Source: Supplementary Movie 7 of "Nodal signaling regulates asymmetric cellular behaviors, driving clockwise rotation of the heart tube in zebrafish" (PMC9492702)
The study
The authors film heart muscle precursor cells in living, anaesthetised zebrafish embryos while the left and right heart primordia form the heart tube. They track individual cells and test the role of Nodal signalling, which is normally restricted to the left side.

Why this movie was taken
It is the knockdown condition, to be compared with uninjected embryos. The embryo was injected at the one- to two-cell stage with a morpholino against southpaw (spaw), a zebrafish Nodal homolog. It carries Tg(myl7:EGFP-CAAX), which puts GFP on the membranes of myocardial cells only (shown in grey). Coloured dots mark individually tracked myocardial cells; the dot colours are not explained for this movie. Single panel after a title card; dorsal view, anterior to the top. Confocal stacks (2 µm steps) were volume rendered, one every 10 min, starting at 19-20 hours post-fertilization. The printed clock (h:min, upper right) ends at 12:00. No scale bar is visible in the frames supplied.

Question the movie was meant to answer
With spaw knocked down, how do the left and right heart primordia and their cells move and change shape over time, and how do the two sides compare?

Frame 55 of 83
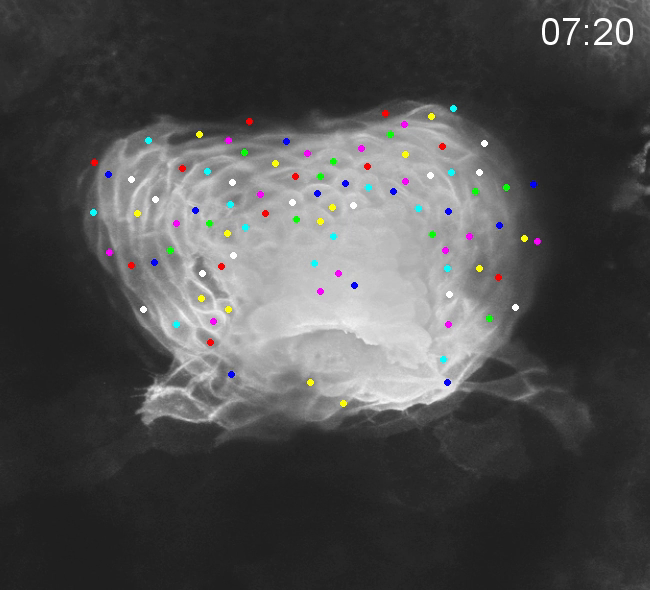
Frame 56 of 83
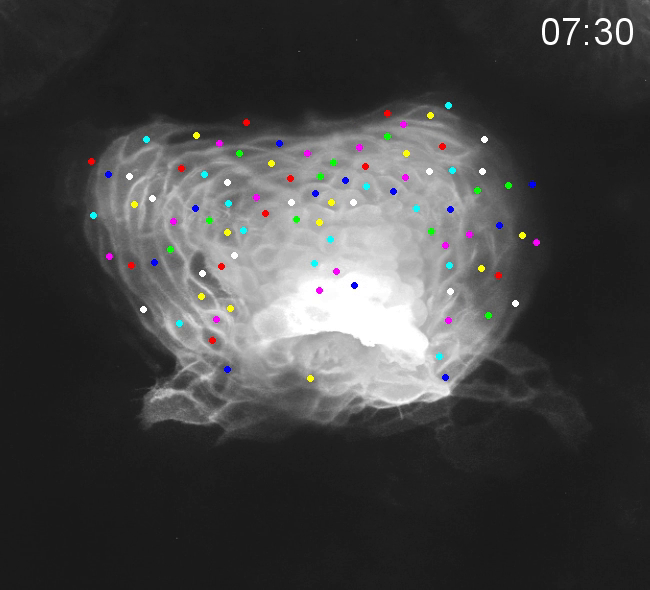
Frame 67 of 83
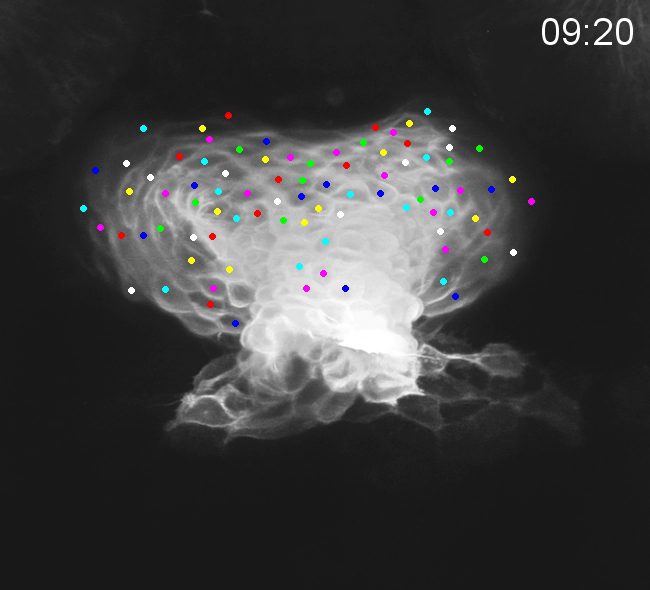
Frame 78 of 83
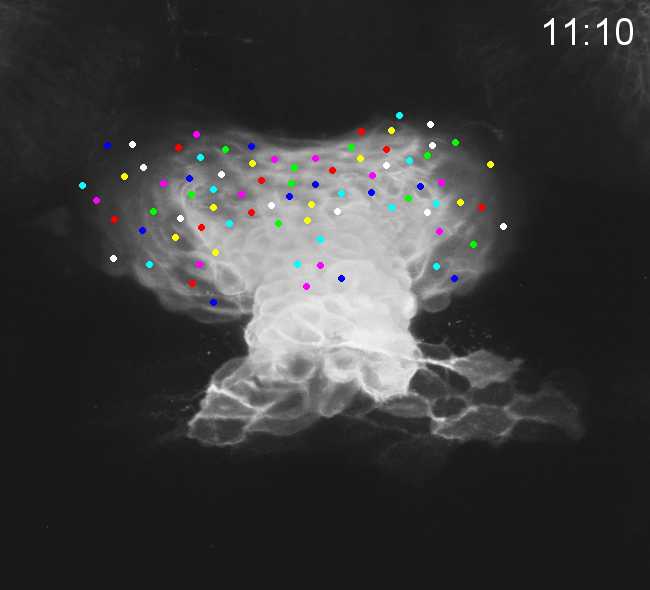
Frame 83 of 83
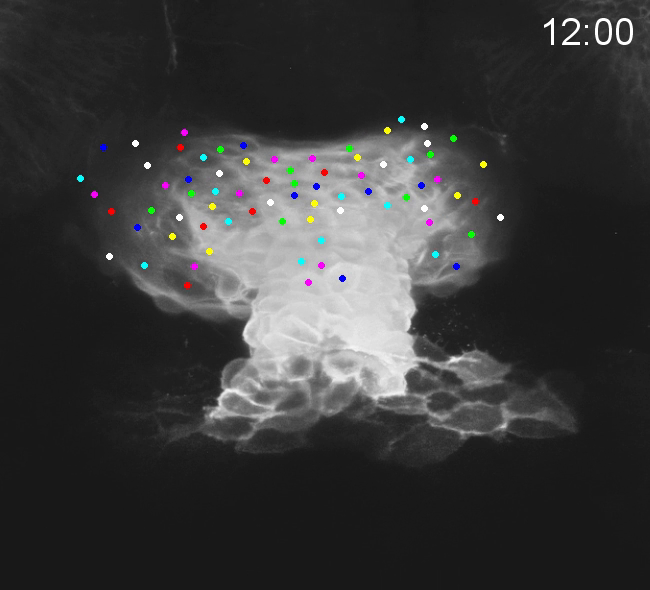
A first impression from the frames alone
Base becomes lopsided to the left, like a late and incomplete left jog, despite spaw knockdown. Once the column is exposed, the left lobe of the base overhangs it farther than the right lobe does, and the difference grows to the end. At 12:00 the left overhang looks roughly twice the right, while the column hardly moves. In normal zebrafish hearts the atrial/venous end jogs left. This could be a residual or Nodal-independent left bias, a chance outcome of randomised jogging, or roll of the embryo. It appears after an interval in which right flank cells led and the disc turned slightly counterclockwise, so early cell lead and final side may be uncoupled.

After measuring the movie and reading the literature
Lopsided knockdown heart: small shift, cause unclear
In one zebrafish embryo with left-sided Nodal knocked down, the heart's broad end overhangs its narrow tube more on the left by roughly 10 micrometres, and tracked cells slide a further 7 micrometres left late on, but the heart's outline does not, so a slight roll of the embryo cannot be told from a small real tilt.

Zebrafish hearts normally swing left as the disc becomes a tube. The first reader saw the broad venous base of this spaw-knockdown heart hang farther over the left of the column, increasingly, and suggested a late, incomplete left jog. The tests that could settle this, 3D alignment to the notochord and the direction across many morphants, cannot be run on one rendered view of one embryo.

The lopsidedness is real. From the outline, the left overhang exceeds the right in 7 of 7 frames measured from 08:50 to 12:00, by 135 to 72 px at first and 138 to 81 px at the end. The offset is about 10 um by my scale estimate.

Whether it grows depends on the measure. The outline says no: the ratio falls from 1.9 to 1.7 and the base midpoint is flat at lower thresholds. The tracked cells say yes: 45 of 46 move left relative to the column, by 16.5 px on average, about 7 um. They move as a unit, 17 of 17 left-lobe cells by 16.0 px and 9 of 9 right-lobe cells by 17.7, while the three cells lowest on the column hardly move. That is a slide or tilt of the base, not a growing left lobe. An embryo roll would look the same, and the left dots end outside visible membrane, so I cannot decide between them.

Nor is the origin clear. Tracked cells keep almost the same average position relative to the disc's hole, then the column, from 00:00 to 08:50 (-21 to -27 px), but the outline moves from centred on the hole to left of it at about 03:20-04:00. The late base midpoint lies near a rough midline estimate and the column to its right, which argues against the base having swung left of the midline.

By comparison the uninjected heart at 08:50 is tilted more than 50 degrees, against about 10 here. No other movie shows a fused spaw-morphant heart. Supplementary Fig. 3e leans the same way, about 1.3 to 1; two images cannot establish a bias.

The paper calls these hearts midline without rotation in 7 of 9 embryos. Its Fig. 7 shows the unequal lobes without comment, and its supplements plot L/R peripheral length and widths but no side offset. Off-centre spaw-morphant hearts are known: PMC3554567 reports left, right and midline jogs, while PMC12539208 finds mutants mostly midline. What is left is one small shift within known variation, its cause untested.

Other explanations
1. Roll or projection change of the embryo, or tracking in fading tissue: about 35%. FOR: left, centre and right of the base slide equally (17/17, 20 cells, 9/9); column cells barely move; the background axis drifts slightly right, 301 to 305-310; left dots end outside visible membrane. AGAINST: both lobes dim in proportion (left 91 to 59, right 67 to 41), so no left-only sinking; a real tilt of the base would also move the base as a unit. No depth data.
2. Bmp-driven random-direction jog, as proposed for spaw morphants (PMC3554567): about 9%. Fits a small left case; nothing here tests Bmp.
3. Consistent residual or Nodal-independent left bias: about 6%. FOR: the one other still leans the same way. AGAINST: n=2 images; spaw absent from the LPM in 60/60 morphants; cells in spaw mutants show no strong left or right displacement.
4. Early rotation uncoupled from final side: not assessable, n=1. The 46 tracks turn about +5 deg (clockwise on screen) by frames 29-38, then counterclockwise to -3 deg by frame 64.

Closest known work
PMC3554567 (Lenhart 2013; opened by passages), nearest: spaw morphants show randomised jogging (left, right or midline), attributed to Bmp4, without detected L/R velocity asymmetry. Same: off-centre hearts after spaw knockdown. Differs: whole-tube direction at 24 hpf, not base-versus-column overhang over time. Left as new: only the small late slide in one embryo. PMC12539208 (2025; opened by passages): spaw mutants mostly midline, no strong left or right displacement of cells. PMC8230053 (review; opened by passages): only background on spaw. Grimes 2020 and Noel 2013 were not returned by the searches and not read.

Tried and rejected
Automatic axis fitting failed on the morphant (8-99 deg by threshold). Background phase correlation gave inconsistent shifts and was not used as drift correction. Mirror axis unstable in frames 58-70. Early outlines before about frame 27 are contaminated by right-side background. Movies 6 and 8 are bifid hearts; Movie 5 ends at 5 h. Claims withdrawn after re-checking: that the offset does not grow by any measure, and that it is shown to be inherited from the early disc.

